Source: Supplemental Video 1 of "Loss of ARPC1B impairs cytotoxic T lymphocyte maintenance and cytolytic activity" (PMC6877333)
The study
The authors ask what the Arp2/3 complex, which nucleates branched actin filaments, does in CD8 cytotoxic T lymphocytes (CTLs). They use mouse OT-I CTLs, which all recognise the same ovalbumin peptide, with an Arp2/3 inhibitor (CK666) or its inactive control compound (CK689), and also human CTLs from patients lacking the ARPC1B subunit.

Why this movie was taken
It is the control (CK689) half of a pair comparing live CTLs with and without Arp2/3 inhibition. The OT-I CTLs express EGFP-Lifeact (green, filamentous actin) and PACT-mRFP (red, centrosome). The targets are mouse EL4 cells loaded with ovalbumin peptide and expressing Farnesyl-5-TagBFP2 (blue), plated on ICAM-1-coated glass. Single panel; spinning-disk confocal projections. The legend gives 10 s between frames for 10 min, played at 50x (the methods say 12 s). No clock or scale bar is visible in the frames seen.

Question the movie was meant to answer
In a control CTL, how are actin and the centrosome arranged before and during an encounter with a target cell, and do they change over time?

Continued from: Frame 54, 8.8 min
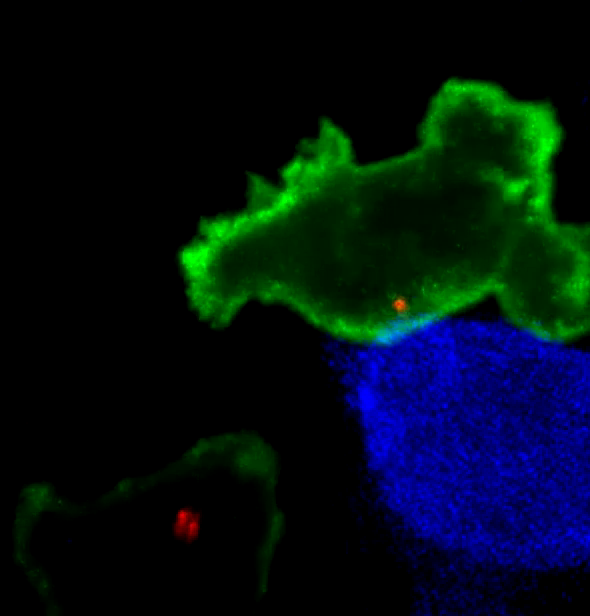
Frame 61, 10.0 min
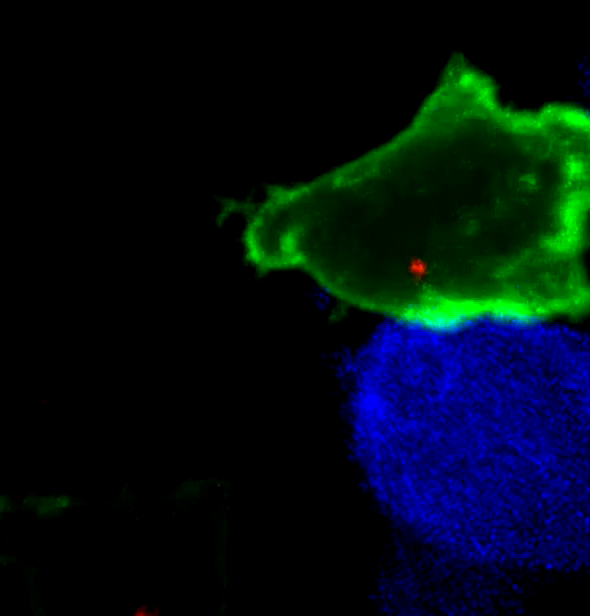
The CTL is refilling its synapse with F-actin as its centrosome withdraws, so the polarisation I called stable at 8.8 min did not last. PACT stays close to the contact until about 9.2 min, as a diffuse Lifeact patch grows around and beside it, perhaps centrosomal actin or an overlying fold. By 9.3 min PACT is already backing away, and it keeps retreating until its separation has about tripled at 10.0 min, close to what it was before its jump at 7.0 min. The patch fades by 9.7 min, and only then does Lifeact condense along the interface, forming a dense band by 10.0 min that fills the formerly dim centre. The retreat thus starts before the dense refilling. PACT moves much farther than the contact itself, so a shift of the interface does not explain this. In other CTLs, cortical actin recovers after granule secretion (PMC6162341) and that recovery can end secretion; here granules are unlabelled, so renewed receptor-driven polymerisation is equally possible.

The gap between the original contact and the flank lobe closes into one broad interface, supporting further spreading on this target. The opposite end narrows and leaves thin, retraction-fibre-like strands. The EL4 cell remains intact; the neighbouring CTL leaves.

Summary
CTLs crawl on ICAM-1 by actin-driven protrusion, then repurpose that actin to grip a target and move the centrosome, which guides lytic granules, toward the contact. The first CTL crawls past the EL4 cell. A second, led by an F-actin-rich lamella and carrying its centrosome by the uropod, arrives at 2.5–2.7 min and pushes the target aside. F-actin gathers at the contact by 2.8 min, and lobes spread over the target until about 4.3 min. The uropod is lost by 4.8 min, with the centrosome closer but undocked.

Contact actin then fades to less than half by 6.0 min, with the opposite cortex bright, and rebuilds by 6.3–6.7 min as a probable ring. The centrosome jumps toward the synapse at 7.0 min and reaches its closest position by 7.5 min, and the cleared centre is clearest at 7.5–7.7 min. The CTL spreads again from 8.2 min. From 9.3 min the centrosome pulls back, and by 10.0 min F-actin refills the contact. The target shows no visible sign of death.

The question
The movie answers it partly: clearly for sequence, less so for synapse geometry. Before contact, F-actin is in a broad front, and the centrosome is at the rear (2.7 min; still rearward at 3.2 min). During contact, both change: actin accumulates (2.8–5.2 min), declines and rebuilds (5.7–6.7 min), and clears from the centre (7.2–7.7 min) as the centrosome arrives (7.0–7.5 min). Arrival comes about 5 min after first contact, near the published 6 min average for CTLs, although there actin falls and the centrosome starts moving within the first minute (PMC4448150). By 10.0 min the contact is refilled and the centrosome is back at about its pre-jump distance, so this polarised state is transient. The oblique view leaves ring shape and membrane docking unresolved. Only one CTL forms a synapse, and without CK666 the movie cannot show which steps need Arp2/3.

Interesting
Centrosome withdrawal starts by 9.3 min, before the dense actin refilling at 9.8–10.0 min, although diffuse Lifeact near the contact rises at about 9.2–9.3 min. They may end a secretion episode, or receptor signalling may restart polymerisation. The overlap is clear, but the cause is unknown. Imaging a granule marker, a degranulation reporter and calcium together would separate these.

The centrosome advances in steps: with the shrinking rear until about 4.2 min, briefly on its own by 4.5 min, a little more as contact actin falls by 6.0 min, then a stall and a jump at 7.0 min, after probable actin clearing. Rear retraction may bring it partway, with microtubule capture completing the move; in other T cells actin clearance is needed for dynein to accumulate at the synapse (PMC6608937). I am fairly confident of the steps, less so of the mechanism. Labelled microtubules, with acute dynein or myosin II inhibition, would test it.

Protrusion away from the target strengthens when contact actin weakens (5.7–6.0 and 8.2–8.8 min). The two sites may compete for actin monomer or Arp2/3, or signalling may fluctuate. Confidence is low to moderate, because ruffling could coincide by chance. Cross-correlating Lifeact over many cells, and tracking photoactivated actin released from the synapse, would test competition.

